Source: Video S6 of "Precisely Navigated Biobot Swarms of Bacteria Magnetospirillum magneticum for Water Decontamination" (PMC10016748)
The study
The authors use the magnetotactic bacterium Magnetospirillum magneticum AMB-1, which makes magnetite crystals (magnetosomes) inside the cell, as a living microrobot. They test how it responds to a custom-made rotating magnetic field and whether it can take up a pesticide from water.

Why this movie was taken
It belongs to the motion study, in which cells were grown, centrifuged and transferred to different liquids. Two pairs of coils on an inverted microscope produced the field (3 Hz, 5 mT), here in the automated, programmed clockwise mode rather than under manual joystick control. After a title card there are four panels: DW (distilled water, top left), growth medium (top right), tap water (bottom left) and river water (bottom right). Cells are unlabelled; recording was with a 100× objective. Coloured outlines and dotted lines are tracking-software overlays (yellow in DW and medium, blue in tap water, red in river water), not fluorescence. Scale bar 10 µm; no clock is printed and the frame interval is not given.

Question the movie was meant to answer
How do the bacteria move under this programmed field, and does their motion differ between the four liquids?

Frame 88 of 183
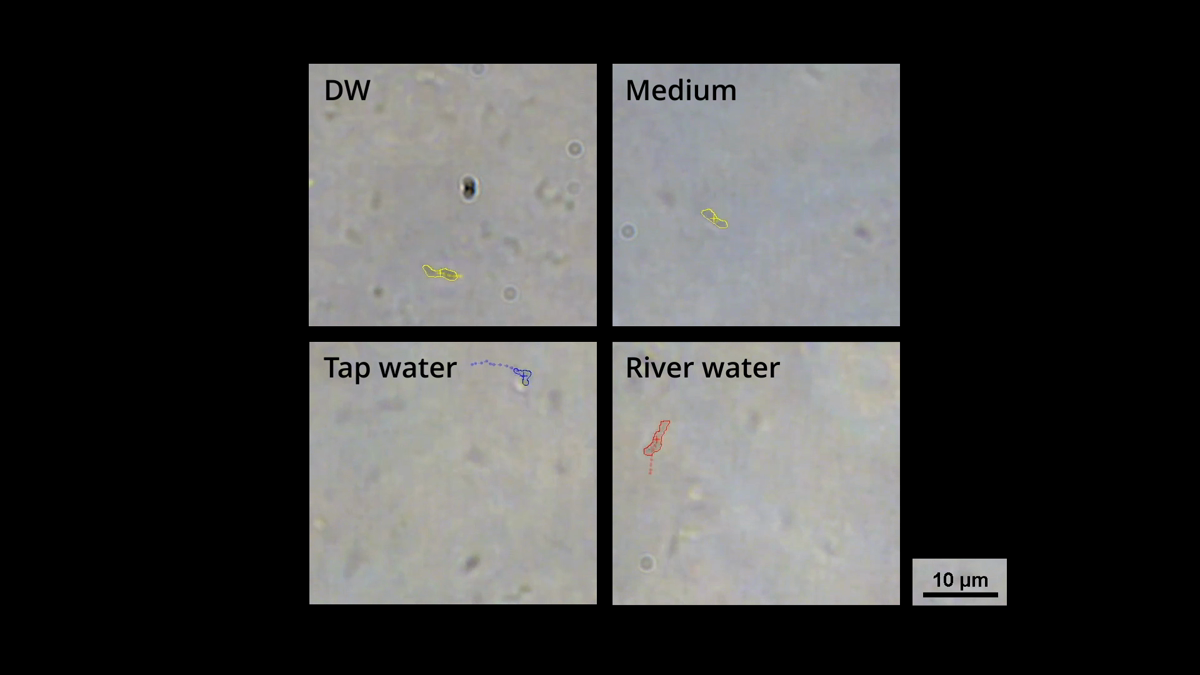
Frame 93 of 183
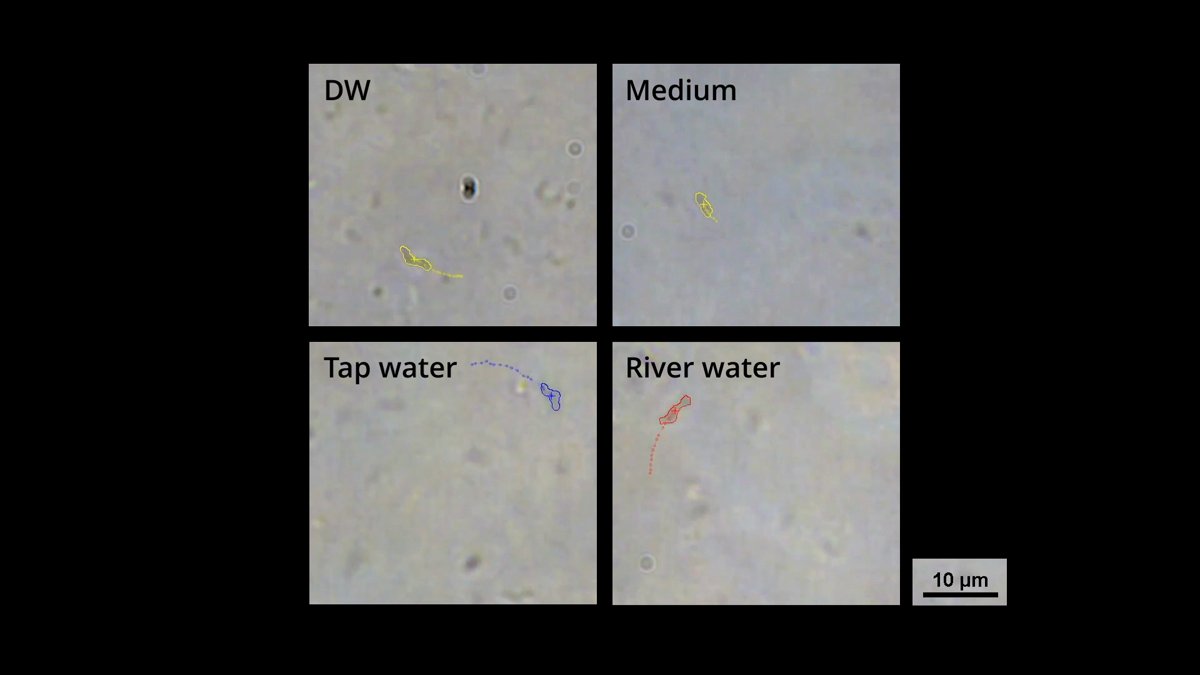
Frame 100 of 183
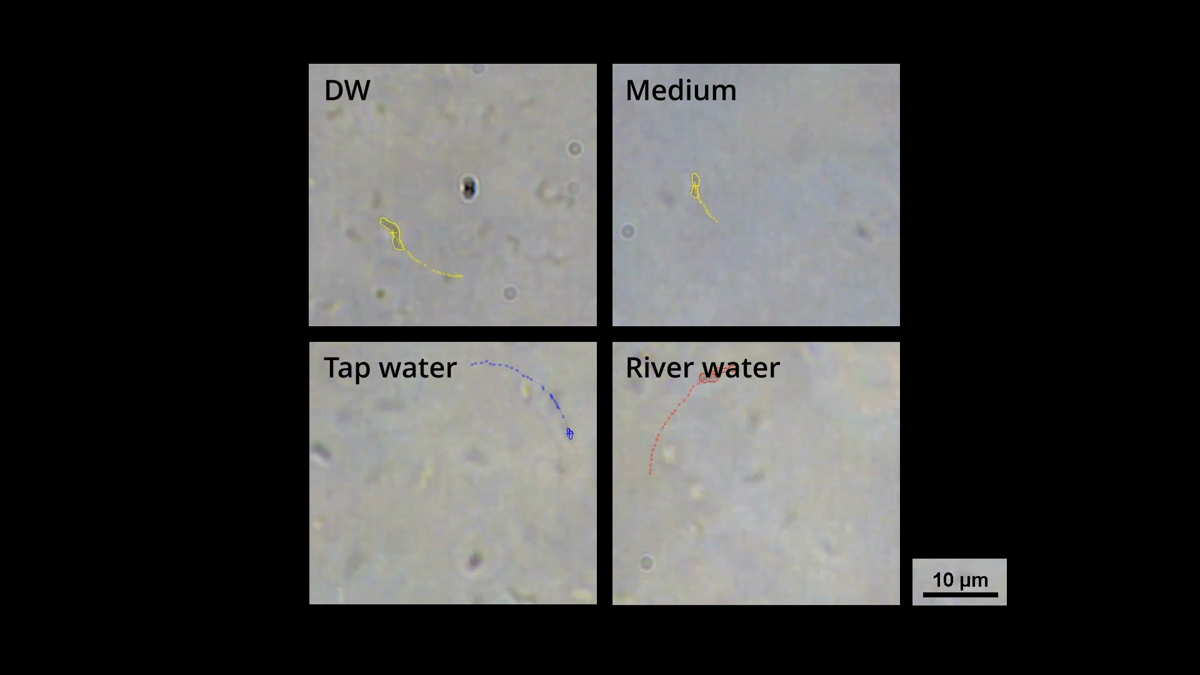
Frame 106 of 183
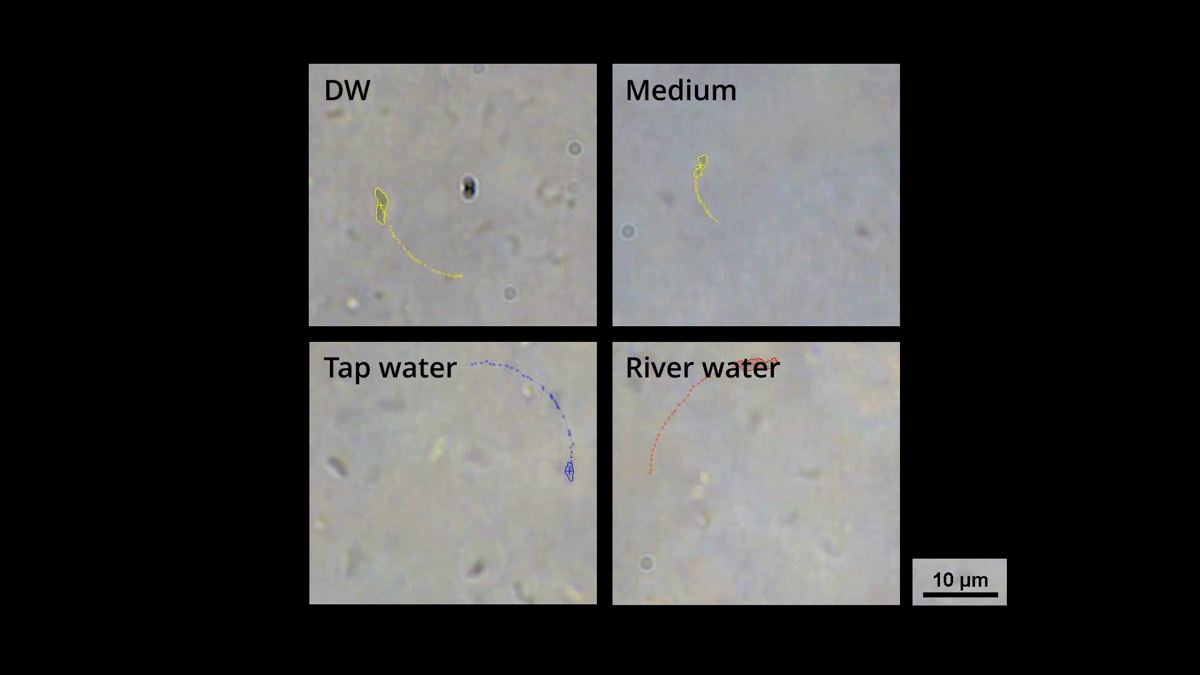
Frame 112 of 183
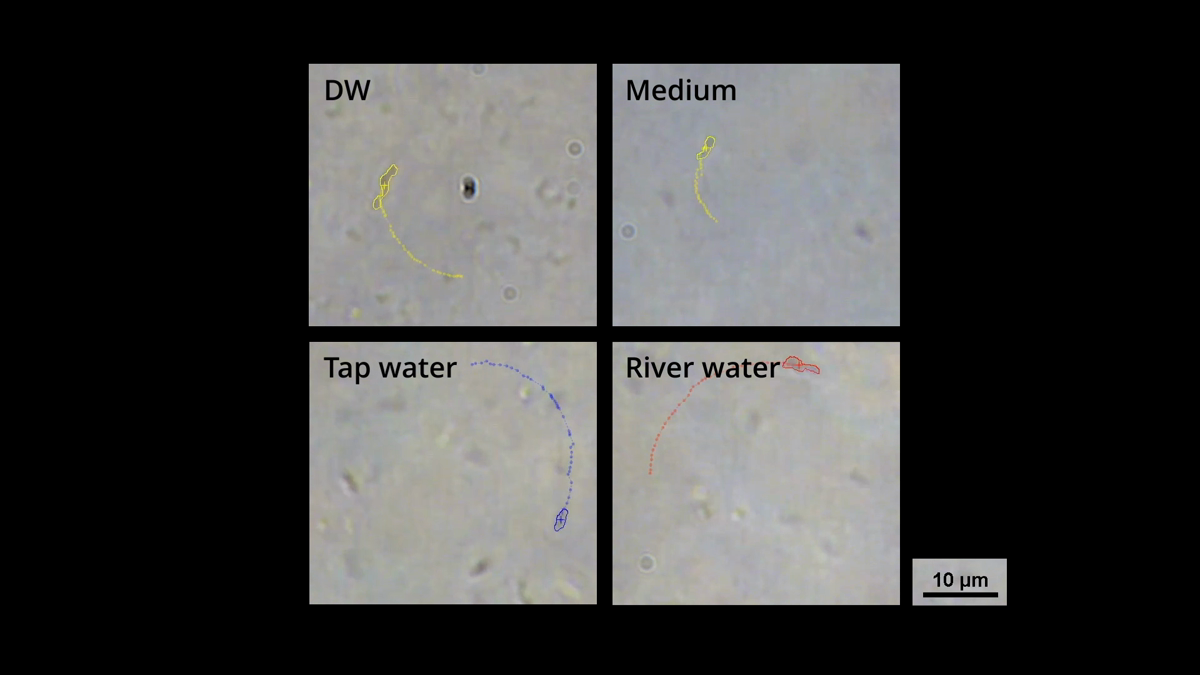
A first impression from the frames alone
Turning is far slower than the stated 3 Hz: circles of 8 to 15 µm radius take about 100 frames. Seen: the tap- and river-water tracks close at about 15 µm radius and the DW track at about 10 µm, each in roughly 95 to 100 frames; the medium cell follows an arc of about 8 µm radius. Geometry: one turn per 3 Hz cycle on a 15 µm radius would need nearly 300 µm/s, and even 8 µm would need about 150 µm/s, against the 44 to 49 µm/s mean cited in the notes for AMB-1. The background does not explain this. Inference: either '3 Hz' is not the rate at which the field direction turns (for example a stepped, slowly programmed direction sequence), or the cells slip continuously behind the field. Steady slip should add a fast wobble at 3 Hz or a harmonic; a slow programme should not.

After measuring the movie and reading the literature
Circles too wide for the stated 3 Hz
All four tracked magnetic bacteria swim circles 5 to 18 times too wide to be one loop per turn of the stated 3-per-second field at the paper's own swimming speeds, most simply because the field direction in this clip turned more slowly, although the field itself was never logged.

What decides the cause cannot be tested here: there is no coil log and no frame interval, and my attempt to calibrate the frame rate failed. What follows separates the circles, which are seen, from the reason, which is inferred.

Magnetotactic bacteria swim forward while the field turns the cell like a compass needle. A cell that keeps up makes a circle whose radius is speed divided by turning rate. At 3 Hz and the paper's mean speeds, radii should be 0.5 to 1.7 µm. Four of four tracked cells instead make circles of 8.1 to 15.0 µm, one turn per 94 to 112 frames. The observation is confirmed for those four cells in one movie. The speeds come from directed runs, so the mismatch of 5 to 18 fold is approximate.

The first reader proposed a slow programme or slip. Slip is physically possible: low published moments put the step-out frequency at 0.9 to 1.9 Hz, although others give about 8 Hz. Slip should add a wobble. For playback of 20 to 60 frames per second, none of four cells shows it, at least 3.8-fold below prediction, and injected wobble is recovered. At 15 frames per second the margin shrinks and at 10 the test fails.

Four cells turn at similar rates, but not identical ones: 19% apart. A common programme at a common playback rate should give equality, so this counts partly against my reading.

Background cells are a divided witness. With overlays masked, orientation turns at the tracked rate in two of four panels, medium and river, mostly in their right halves; it fails in distilled and tap water. An earlier, looser mask did not give this rate in river. Of six neighbour tracks, one is probably the tracked cell itself, two agree in heading and three do not. I therefore do not claim population-wide synchrony.

The best reading, about 70%, is that the field direction turned about once per loop and 3 Hz does not describe this in-plane turn. A fast component over slow steering, and true slip, each keep about 12%.

The paper prints the circles (Figure 2), the speeds (Figure S5) and 3 Hz; I found no loop period. The nearest paper opened, PMC12333422, already says lower frequency gives larger circles. What remains is a probable reporting inconsistency, which is what I mean by 'artefact', useful to someone repeating the set-up but not new biology.

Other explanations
A. Slip behind a true in-plane 3 Hz field, about 12%. For: moments of 0.5-1e-16 A m2 put step-out at 0.9-1.9 Hz, and the observed rate needs about 7e-17 (inference). Against: no beat wobble in 4 of 4 cells at 20-60 fps. At 15 fps the margin is only 2-5 fold; at 10 fps the test fails (DW injection not recovered, 0.36 against 0.61 px). The scatter argument (rate scales as moment/drag squared) rests on four cells only.
B. Slow steering plus a separate 3 Hz component (out of plane, or oscillating), about 12%. For: 3 Hz is also stated for straight joystick runs. Against: only two coil pairs described, driven pi/2 apart. Not separable here.
C. Fast camera, loops really at 3 Hz, about 2%. Needs 150-280 µm/s against 10-32 and 44 +/- 18.
D. Wrong scale bar, about 2%. Would need a 5-18 fold error; cells would be sub-micrometre.
E. Circling at a surface without field control, about 2%. Against: same sense in 4 of 4 panels, coherent background in 2 of 4.

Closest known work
Nearest, opened in passages: PMC12333422, a later AMB-1 biobot paper citing this set-up. Same: 5 mT rotating field, clockwise in-plane circles, about 25 µm/s; it compares 0.5 with 3 Hz and states that lower frequency gives larger circles. Differs: it does not revisit the 2023 circles. What is left as new is only the mismatch between these four circles and the printed 3 Hz.
PMC3861366, opened in passages: AMB-1 moment, drag and speed from field reversals; no rotating-field result in the passages read.
PMC13141824, opened in passages: only cites Erglis 2007.
PMC1929029 (Erglis 2007, magnetotactic bacteria in a rotating field): not in the open collection, so the classic slip result was not checked.
PMC10924878: search entry only.

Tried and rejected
Neighbour tracking gave six tracks in all (DW 1, medium 2, tap 3, river 0). Three lie within 10 deg of the tracked heading, but one of these (medium, frames 76-91) is probably the tracked cell before the outline moves, leaving 2 of 5. The other three go against synchrony: DW turns the opposite way (+4.8 deg/frame, poor consistency 0.23), and two tap tracks are 52-60 deg off and hardly turn (-0.6, +0.6). Too few to decide.
Motion-compensated stacking settled on its lowest speed almost everywhere; headings agreed within 20 deg in river from frame 116 on, but not in DW or tap. Not used.
Looser-mask orientation also failed in DW and tap and gave -1.4 in river; the -3.3 appears only with the tighter mask of a check.
Radial wobble at periods of 20-26 frames exceeds the shuffled null in DW, tap, river (1.05-1.33 px) and slightly in medium at 20 (0.70 against 0.57). It is still below the slip prediction; tracking jumps or non-round paths are possible, untested.
Frame rate from straight runs: a check gave partial tracks, a check ran out of memory.

